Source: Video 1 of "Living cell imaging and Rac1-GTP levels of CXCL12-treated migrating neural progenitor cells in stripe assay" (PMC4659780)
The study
The authors culture neural progenitor cells (NPCs) from embryonic day 13.5 mouse forebrain as neurospheres, dissociate them into single cells and seed them on surfaces printed with protein stripes (stripe assay). They use the assay to study how the chemokine CXCL12 affects NPC migration and polarization, with BSA-only stripes as control.

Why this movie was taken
It is the live-imaging record for the migration part of the work, with a CXCL12 stripe. Single panel: cells in greyscale, apparently transmitted light, with the printed stripe in green. The paper says FITC-BSA marks the control stripes green; the same label is probably used here but is not stated for this movie. The methods mention LifeAct-RFP and Hoechst labelling, but neither is evident in the two frames seen. Images every 30 min for 5.5 h in total; the file has 151 frames, many repeated, so file frames are not separate time points. No clock is seen. Scale bar 10 µm.

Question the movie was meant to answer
How does an NPC near a CXCL12 stripe behave over several hours, and does its position or shape change relative to the stripe?

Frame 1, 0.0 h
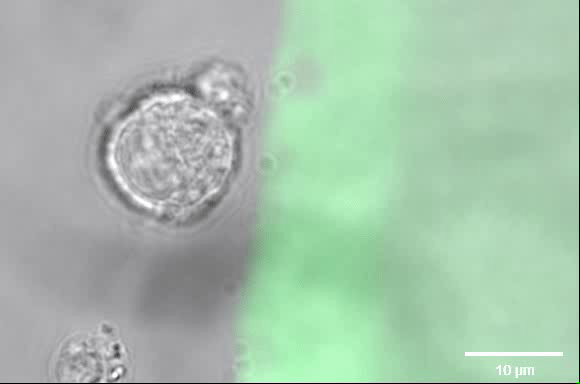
A neural progenitor from embryonic mouse forebrain, freshly separated from its neurosphere, sits just outside a stripe of printed protein containing CXCL12. In the developing brain, such progenitors commonly carry CXCR4, the Gi-coupled receptor for this chemokine. Work in other migrating cells shows that CXCR4 signalling through PI3K and Rac can bias actin assembly toward the ligand, setting up a front that protrudes and grips and a rear that contracts. The experiment asks whether a printed source can do this here. CXCL12 bound to the surface would act mainly once a protrusion touches it, whereas any that leaches off could be sensed at a distance.

At the start the cell is round, about 13 µm across, with a smooth, refractile rim and granular cytoplasm; it has no lamellipodium or leading process, so it is probably only weakly attached and not yet spread. Its nearest edge lies roughly 3 µm from the stripe. A small cluster of bleb-like vesicles adjoins its stripe-facing upper flank. These could be membrane blebs, an early protrusion, or remnants of a neighbour from dissociation, so they do not yet establish polarity. A smaller, granular body farther from the stripe may be a dying cell.

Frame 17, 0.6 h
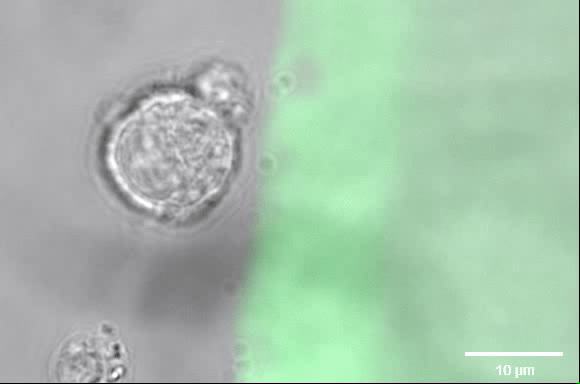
The progenitor shows no measurable response yet: it remains round, has no leading process, and its gap from the CXCL12 stripe and the vesicle cluster on its flank are unchanged. This stillness probably says little about the cell's physiology. In a living cell, organelles and cytoplasmic granules shift within minutes, yet here every granule keeps exactly the same position. The likeliest explanation is that one exposure is being repeated, so the labelled 0.6 h may not represent elapsed time.

It therefore cannot be read as a delay in CXCR4 signalling, a failure to sense the chemokine, or weak adhesion. Nor does it settle whether the vesicle cluster is part of the cell, since live blebs would expand and retract within a minute or so and a held image could not show that.

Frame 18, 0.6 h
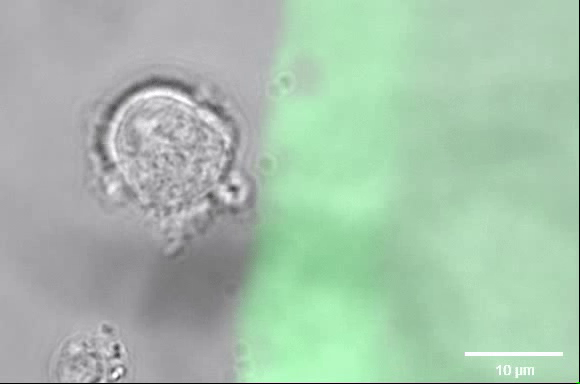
The progenitor has broken its round symmetry, probably by loosening or remodelling its actin cortex on one side. The side farthest from its former vesicle cluster now sends out ragged, granular protrusions reaching about 4 µm, and its refractile rim fades there, as expected if that margin is thinning and beginning to spread. The opposite side stays smooth and domed. The cluster on the upper flank is gone, and a rounded vesicle now sits on the lower stripe-facing flank, about 1 µm from the stripe, with a second small one on the flank facing away. Blebs could have retracted and reformed, or the weakly held cell could have rolled; 30 min between exposures cannot separate these.

The body has hardly moved, and the main protrusion runs roughly along the stripe, so this is asymmetry in one exposure, without clear CXCL12 guidance and not yet a lasting front. The smaller body is nearly identical to before while the progenitor changes, which fits dead or dying material.

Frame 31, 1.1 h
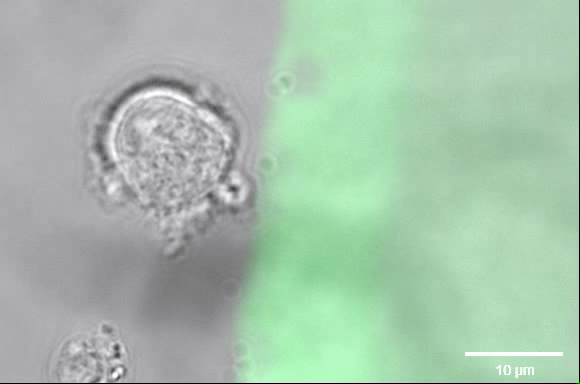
The progenitor shows no new activity: its body, the ragged protrusions along the stripe and the vesicle about 1 µm from the CXCL12 stripe are all unchanged. Even the granules inside the cell keep the same pattern, although in a living cell they would reshuffle within minutes, so this is almost certainly the same exposure held rather than half an hour of rest.

The hold therefore cannot show that the protrusions are stable or have gripped the surface, or that the vesicle pauses at the stripe edge. Ragged, granular outgrowths like these could be early spreading, but also blebbing from a stressed cell after dissociation. The next real exposure can separate these: spreading should flatten and extend the margin, while blebs should be replaced by others elsewhere.

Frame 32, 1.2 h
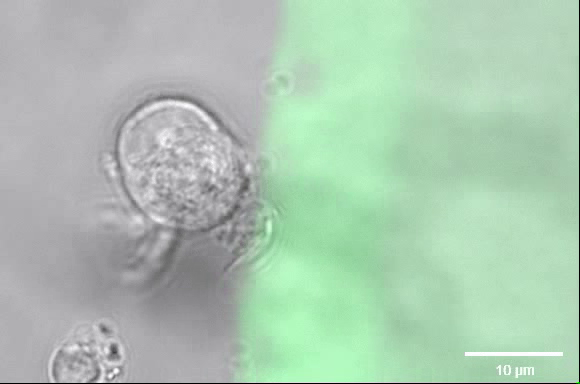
The progenitor now puts out a broad protrusion on its stripe-facing flank, its first to reach over the CXCL12 stripe. Where the vesicle sat, a granular fan with a curved, refractile edge overlaps the stripe border by about 1–2 µm. It could be a ruffle built by Rac and branched actin, or a large bleb; actin is not visible here, and a thin lamellipodium would usually exclude granules. The overlap is seen only from above, so contact with the printed protein is probable rather than shown. The body has elongated toward it and shifted almost 2 µm, partly toward the stripe; granular cytoplasm fills the near side, leaving a clearer, smooth-rimmed region opposite.

The earlier ragged outgrowths did not flatten into a stable front, so they were probably transient. A second process, about 6 µm long, points away from the stripe and is blurred, perhaps because it is lifted off the surface. The cell may therefore be probing in several directions. Local CXCR4 activation could have favoured the fan, but chance contact remains possible; if it grips, it should persist and pull the body across.

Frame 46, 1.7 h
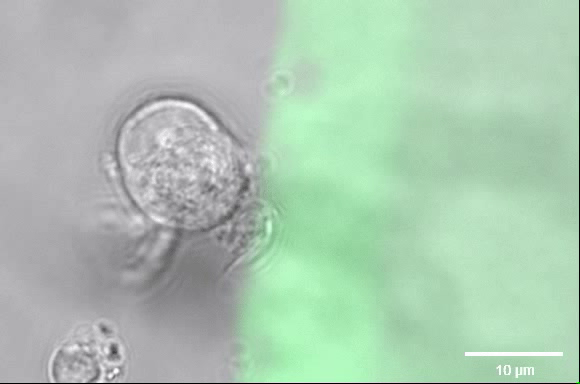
The progenitor shows no new behaviour: the stripe-facing fan, the process pointing away and the tilt of the body are all as before. The granules inside the cell and the fan keep the same arrangement, so this is again one held exposure. It cannot show that the fan has gripped the CXCL12 stripe, nor that it has failed to pull the body across.

The fan could still be a thick ruffle or a large bleb, resting on the printed protein or hanging over it. If it is adhering, the next real exposure should show it flatter and farther onto the stripe; a bleb would probably have been withdrawn or replaced.

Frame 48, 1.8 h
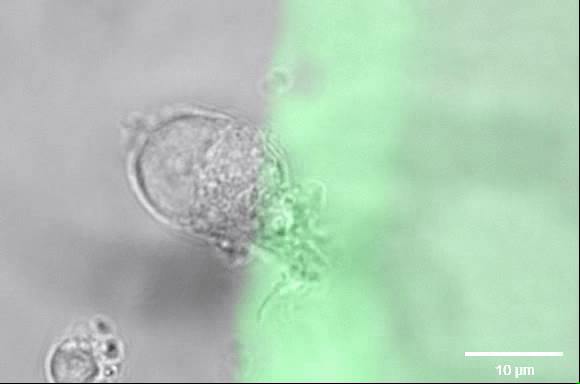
The progenitor has extended its front onto the CXCL12 stripe and in this exposure is asymmetric along an axis that crosses the border. Where the fan was, irregular, looped protrusions reach about 8 µm past the edge, with a fine strand that curves back toward the border. The process that pointed away is gone, leaving only a small tuft at the rear. The front of the body overlaps the stripe by about 2–3 µm, while the rear has advanced just 1–2 µm, so the cell has mostly lengthened rather than moved across.

Granular cytoplasm packs the front, while the smooth, clear region behind it is probably the nucleus, an order common in migrating neural cells, where the Golgi and centrosome move ahead of the nucleus [PMC4289176]. The farther reach and flatter look favour spreading and grip over a single large bleb, though adhesion is not seen directly. Local CXCR4–Rac signalling could be reinforcing this side while others withdraw, but better adhesion to the printed protein would look similar. A committed front should persist and next bring the nucleus forward.

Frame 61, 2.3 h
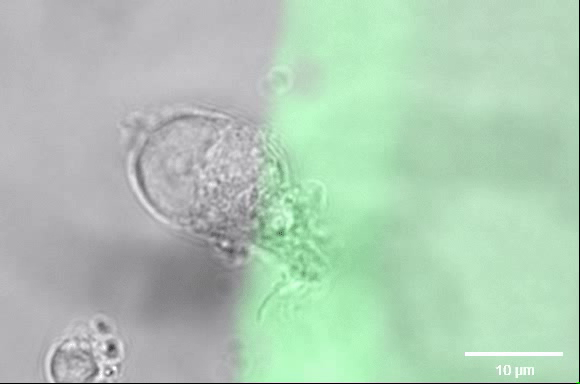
The progenitor shows no new behaviour: the looped protrusions on the CXCL12 stripe, the fine strand, the rear tuft and the probable nucleus are all where they were. The granules packed in the front keep the same arrangement, so this is again one exposure held. The nucleus's failure to advance is therefore not evidence of a stall, and the front's persistence is not evidence of grip.

The strand is ambiguous. It curves back toward the stripe border rather than deeper into the stripe, so it could be a probing filopodium or a retraction fibre left by a margin that spread and withdrew between exposures. A filopodium would probably have moved or gone by the next real exposure, whereas an anchored fibre could remain and would suggest adhesion to the printed protein.

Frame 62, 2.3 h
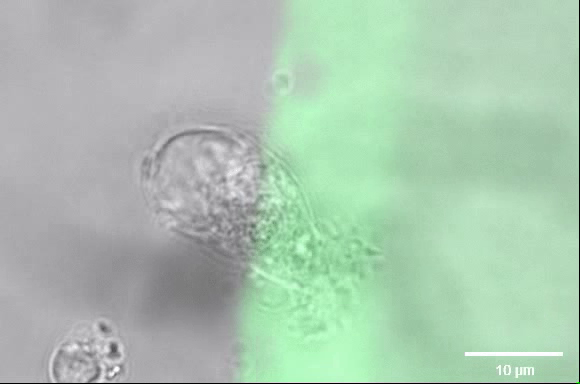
The progenitor is now polarized toward the CXCL12 stripe: its front has stayed on this side over successive distinct exposures and has grown to reach about 13 µm past the border, nearly across the bright band along the stripe's edge. The front has two ragged, granular lobes, one pointing across the stripe and one more along it. Persistence and wider coverage favour a spreading, gripping margin, probably fed by branched actin, over a large bleb.

The body now tapers into the front along two fairly straight edges, as if the cortex were stretched between rear and front, and granular cytoplasm extends farther onto the stripe. The rear has advanced about 1.5 µm and its tuft has nearly gone, so the cell is starting to follow, though the front still outruns it by several micrometres. The probable nucleus has a less distinct outline, and its advance cannot be judged separately.

The curved strand has disappeared, which fits a probing filopodium, though a retraction fibre could have released. CXCR4 signalling could sustain this front, but adhesion to the printed protein remains an alternative.

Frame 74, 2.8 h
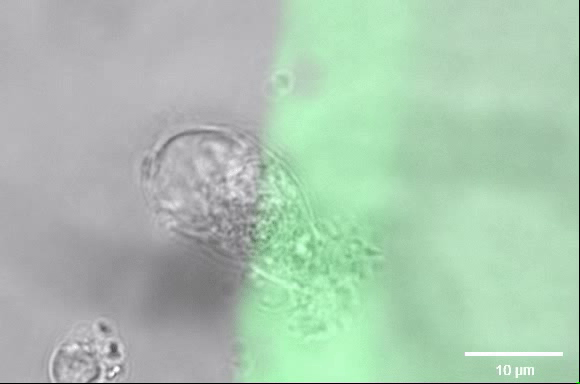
The progenitor shows no new behaviour: the two-lobed front on the CXCL12 stripe, the tapering body and the rear are all where they were. The granules and small folds within the front also keep the same arrangement, so this is one exposure held again, and the rear's failure to advance is not evidence of a stall.

Both lobes look granular and ruffled, so the front may still be exploring, with actin assembly probably shared between competing sites rather than fixed on one leading edge.

The crossing lobe ends near the far side of the bright band, but this is not the far edge of the stripe: beyond it the label continues to the edge of the view at roughly two-thirds of the band's strength, whereas it is absent on the side the cell came from. The band is probably a brighter rim of a wide stripe. A lobe that advances beyond it would still be over labelled protein, so only a return across the first border would show the cell leaving.

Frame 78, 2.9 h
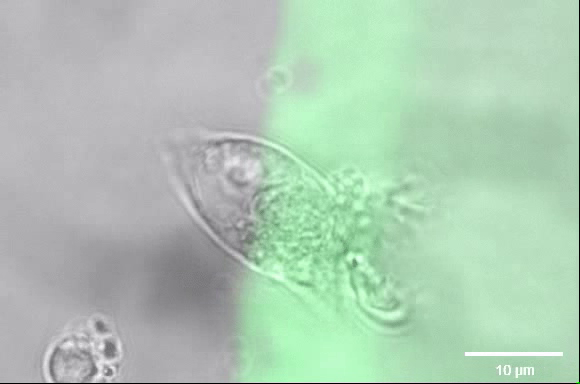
The progenitor is now moving its body onto the CXCL12 stripe, not just lengthening. Its rounded rear has narrowed to a blunt, blurred point and advanced about 2 µm, and most granular cytoplasm is already across the border. The smooth, clear region behind it, now containing a compact body that could be a nucleolus or a vacuole, also lies closer to the stripe. If that region is the nucleus, it is following, pulled by the front or pushed by rear actomyosin contraction; no nuclear label shows this. A rear still attached to the surface could also give this taper.

The front has split into a branched, finger-like tuft and a smooth-edged loop, which could be a ruffle or bleb. Both reach beyond the bright band, the tuft to about 18 µm past the border, yet both remain over the dimmer labelled area that continues from it. This is therefore deeper entry into the stripe rather than escape from it, and the brighter rim does not stop the front. CXCR4 guidance, adhesion and simple persistence all remain possible.

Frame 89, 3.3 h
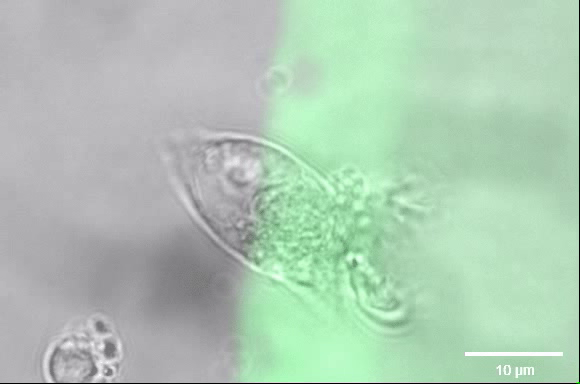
The progenitor shows no new behaviour: its tapered rear, the granular cytoplasm on the CXCL12 stripe, and the branched tuft and smooth loop at the front are all where they were. Fine granules and delicate front projections should change within minutes in a living cell, so this is again one exposure held. It cannot show that the rear is stuck or that the two front branches are stable.

The case for body movement rests mainly on the advancing rear and the cytoplasm already across the border. If one branch wins the competition for actin and adhesion, the next real exposure should show the other withdrawn and the rear drawn farther toward the stripe.

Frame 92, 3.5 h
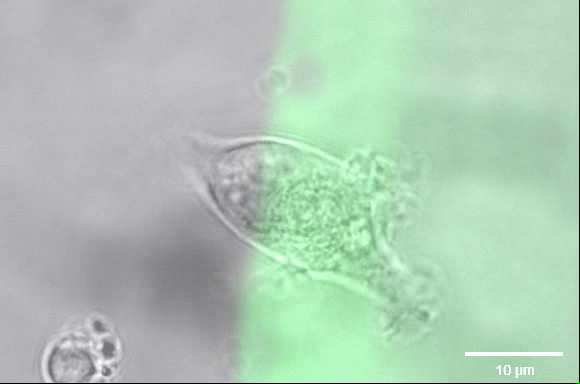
The progenitor is now carrying most of its body onto the CXCL12 stripe, with roughly two thirds of the granular cell mass across the border. Its rear has advanced about 2–3 µm and pinched into a blurred, two-cornered tail, as expected if actomyosin contraction pulls it against lingering attachments.

The finger-like tuft has withdrawn or been replaced by a low, ruffled lobe. The other lobe persists, its smooth loop turned into a ragged tip about 20 µm past the border. Taut, inward-curving edges join the two lobes and flank the persistent one, a shape that in other cells marks cortex under tension between anchored points. This suggests grip, although a margin withdrawing between two lobes could look similar and adhesions are not visible.

The persistent lobe extends past the bright rim but is still over the dimmer labelled protein, so the cell is going deeper into the stripe. The compact body has gone, which weakens the nucleolus reading, although a focus shift could hide it. CXCR4 guidance and ordinary adhesion remain unresolved.

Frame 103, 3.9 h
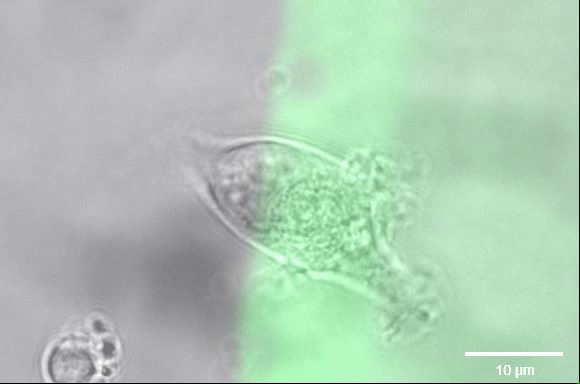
The progenitor shows no new behaviour: its two-cornered tail, the granular cytoplasm on the CXCL12 stripe and both front lobes are all where they were. The granules and the fine ruffles at the lobe tips keep the same arrangement, so this is again one exposure held. It says nothing about whether the rear is stuck or the cell has settled on the stripe.

The tail offers a better test of grip than the shape of the front, whose ruffled lobe tips may be partly lifted off the surface. If the tail's corners are attached and myosin is pulling on them, the next real exposure should show them drawn into thin trailing fibres, or released, with the rear rounded and the body farther onto the stripe.

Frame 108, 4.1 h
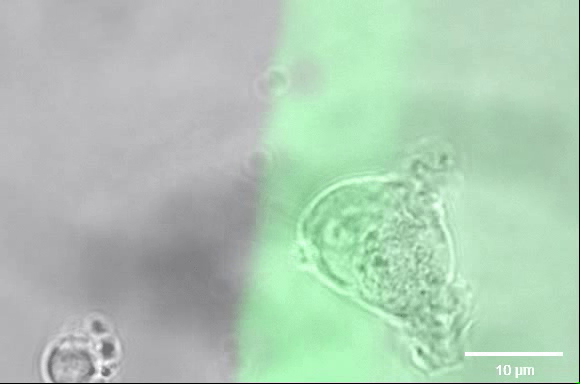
The progenitor has released its rear and drawn its whole body across the CXCL12 stripe border. The rear advanced about 12 µm between exposures, against 1–3 µm before, while the front gained only 3–4 µm, so the cell shortened and its rear rounded. Myosin contraction with loss of rear attachment probably did this, but 12 µm over one 30-min gap averages only about 0.4 µm per minute, so a sudden release and a steady, gradual detachment would look the same. Either way the front must have held well enough for the rear to come to it, the best evidence yet of grip. A small tuft at the rear may be withdrawn tail membrane. The small ring on the border behind the cell was already there at the start, before the cell reached the stripe, so it is uncovered debris rather than shed membrane.

A smooth, rounded region with a compact body inside lies behind the granular cytoplasm, reviving the reading of a nucleus trailing the front, still without nuclear label.

The two lobes now span about 23 µm along the stripe, with a smooth margin between them. The body has also shifted along the stripe and lies partly on the bright rim and partly on the dimmer labelled area beyond, so it is wholly on the stripe; guidance, better grip and chance entry remain inseparable.

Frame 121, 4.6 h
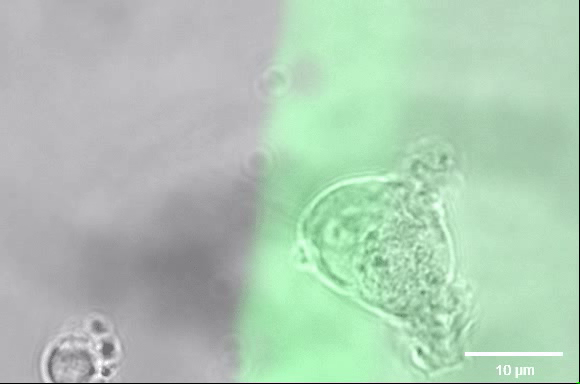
The progenitor shows no new behaviour: its rounded rear, the small rear tuft, the smooth region with its compact body and both front lobes are all as before. The granules keep the same arrangement, so this is again one exposure held. It cannot show that the cell has settled on the CXCL12 stripe or that its two lobes are stable.

With the rear drawn in, the next real exposure should show whether the cell renews its front deeper into the stripe, turns along it or rounds up.

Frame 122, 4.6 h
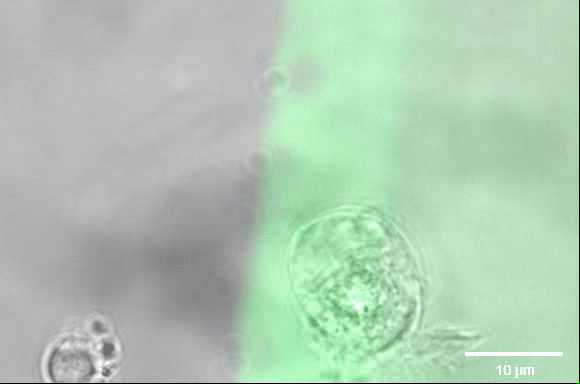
The progenitor has withdrawn its two-lobed front and rounded up on the CXCL12 stripe. The upper lobe and rear tuft are gone, and the margin between the lobes has drawn back about 3 µm. The body, now about 14 by 16 µm, has shifted roughly 3 µm along the stripe and about 2 µm back toward the border it crossed, so about two thirds of it lies within the bright rim. Granular cytoplasm now packs the lower side and the clearer region the upper. The internal axis may have turned along the stripe, or a loosely held cell may have rolled; the compact body is no longer identifiable.

One tapered process, reaching about 6 µm beyond the body, still points past the bright rim, over dimmer labelled protein. It could be a new front or a remnant of the lower lobe. The lower margin, facing along the stripe, has lost its smooth rim and spreads into a ragged fringe that runs out of view, so a second front there is possible.

The pullback kept the cell on the stripe. Ordinary retraction between migration cycles, stress, early mitotic rounding or a stronger cue in the bright rim could each explain it; no condensed chromosomes are visible.

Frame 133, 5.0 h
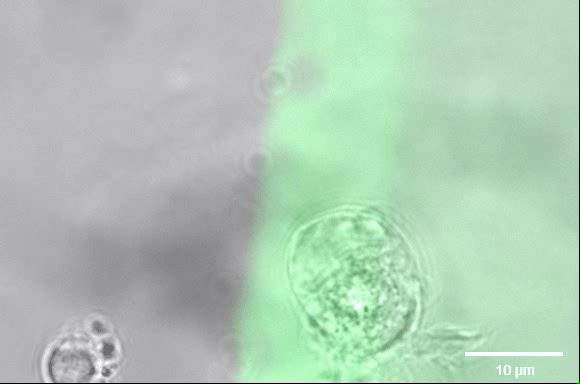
The progenitor shows no new behaviour: its rounded body, mostly within the bright rim of the CXCL12 stripe, the single process pointing past that rim and the ragged lower margin are as before. The granules in its cytoplasm keep the same arrangement, so this is again one exposure held. It cannot show that the cell has settled on the stripe, that the process is anchored, or that rounding is complete.

The next real exposure could separate the explanations. A pause between migration cycles should end with a new front, across the stripe from the process or along it from the lower margin. Mitotic entry should bring further rounding and perhaps visible chromosomes, and stress would more likely bring blebbing or shrinkage.

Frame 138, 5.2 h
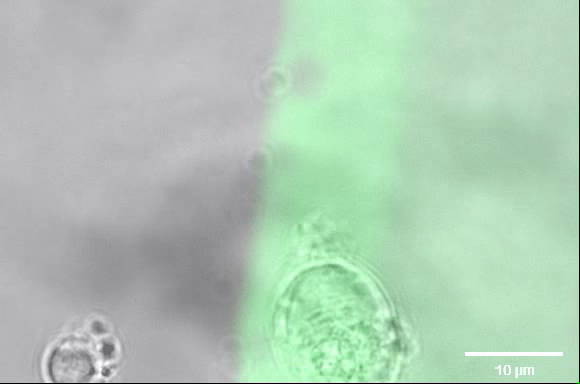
The progenitor has moved along the CXCL12 stripe instead of farther across it. Its upper margin has shifted 5–6 µm along the stripe while its side stays about 3–4 µm inside the border, and the debris nearby stays put, so this is real displacement. The process pointing past the bright rim is gone, leaving at most a small ruffled bulge on that flank. If the cell is crawling, actin assembly has shifted away from the crossing direction, perhaps because CXCR4 signalling or grip is stronger on the rim, though chance turning would look the same.

A granular tuft about 4 µm long trails behind the body. It could be withdrawn tail membrane, blebs or a new protrusion. Granular cytoplasm lies on the advancing side, with a smooth, sharply outlined region behind it that may be the nucleus, the same order as when the cell crossed the border. This favours crawling, but a rounded, loosely held cell could also have rolled or been pushed, so mitotic rounding or stress is not excluded. The cell's far side is out of view, so a new front cannot be confirmed.

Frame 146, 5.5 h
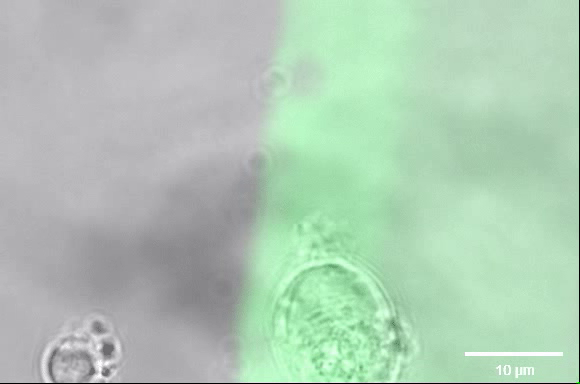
The progenitor shows no new behaviour: its rounded body near the border of the CXCL12 stripe, the trailing granular tuft and the small flank bulge keep the same arrangement down to the granules, so this is one exposure held to the end. It cannot show that the cell has stopped or settled.

Over the whole movie, the progenitor began just outside the stripe, extended an exploratory front onto it and drew in its rear. It reached past the bright rim over dimmer labelled protein, then rounded up and shifted along the stripe, without returning across the border. That sequence fits CXCR4-guided protrusion followed by contraction, but a single cell without receptor blockade or a matched recording over hours on a BSA stripe cannot separate guidance from adhesion or chance.

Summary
A migrating neural progenitor probably moves by pushing out an actin-driven front, gripping and contracting its rear. CXCL12 could bias this cycle through CXCR4, not visible here; blocking CXCR4 abolished CXCL12-induced migration of stem-cell-derived neural progenitors in another assay [PMC3013129]. At 0.0 h the progenitor was round, about 3 µm outside the stripe. From 0.6 to 1.7 h it protruded in several directions, including away from the stripe. At 1.8–2.3 h a front spread over the printed protein and persisted; from 2.9 to 3.5 h the rear tapered and most granular cytoplasm crossed. By 4.1 h the rear had been drawn in and the whole body was across. By 4.6 h it had rounded up, and by 5.2–5.5 h it had shifted along the stripe without leaving it.

The stripe has a bright band along its edge, but label continues beyond it at roughly two-thirds strength to the edge of the view. Once across the border, the cell therefore never left labelled protein. Only ten distinct exposures are shown, so the labelled times are approximate. Debris drifted 0.4–1 µm against a stripe image that never changes and may have been taken once; displacements of about 1 µm are unreliable.

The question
The movie answers the descriptive question clearly: this progenitor changes both position and shape relative to the stripe. It is round and outside at 0.0 h, asymmetric at the border at 1.2–1.7 h, elongated across it at 2.9 h, entirely across at 4.1 h and rounded on the stripe from 4.6 h. Its centre went from about 10 µm outside the border to about 13 µm inside at 4.1 h, then to about 10 µm inside at the end.

Whether CXCL12 caused this is answered only partly. Stable extension followed overlap with the stripe, which fits locally sensed, bound ligand; the early protrusions in several directions give no sign of strong sensing at a distance. In the paper's shorter actin recordings, a cell beside a BSA stripe stayed round for 87 min, while one near a CXCL12 stripe spread a broad front. These are single cells filmed for polarization, so guidance, adhesion and chance remain inseparable for the migration seen here.

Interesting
1. The progenitor's granular cytoplasm gathers toward the front, with a smooth region behind (1.2–4.1 h), and lies on the advancing side again at 5.2 h. This could be organelles ahead of a trailing nucleus, as in other migrating neural cells [PMC4289176]; the companion CXCL12 recording shows Hoechst signal behind a LifeAct-rich front. Confidence: high for the order, moderate for the nucleus. Test: image Hoechst with centrosome and mitochondrial markers.

2. The rear advances 1–3 µm per exposure, then about 12 µm by 4.1 h. This could reflect detachment under myosin contraction, either sudden or gradual. Confidence: high for the uneven advance, low for the mechanism. Test: image every 10–30 s with LifeAct and an adhesion marker, with and without blebbistatin.

3. The front reaches beyond the bright rim over dimmer labelled protein (2.9–4.1 h), then withdraws, and the cell rounds and shifts along the stripe (4.6–5.5 h). A stronger cue or grip in the rim could hold it; rolling, stress, ordinary retraction or mitotic entry are alternatives. Confidence: high for the withdrawal, low for the cause. Test: map printed CXCL12 itself across rim and interior, then compare many cells with AMD3100 (a CXCR4 blocker) and on BSA stripes, with DNA labelled.

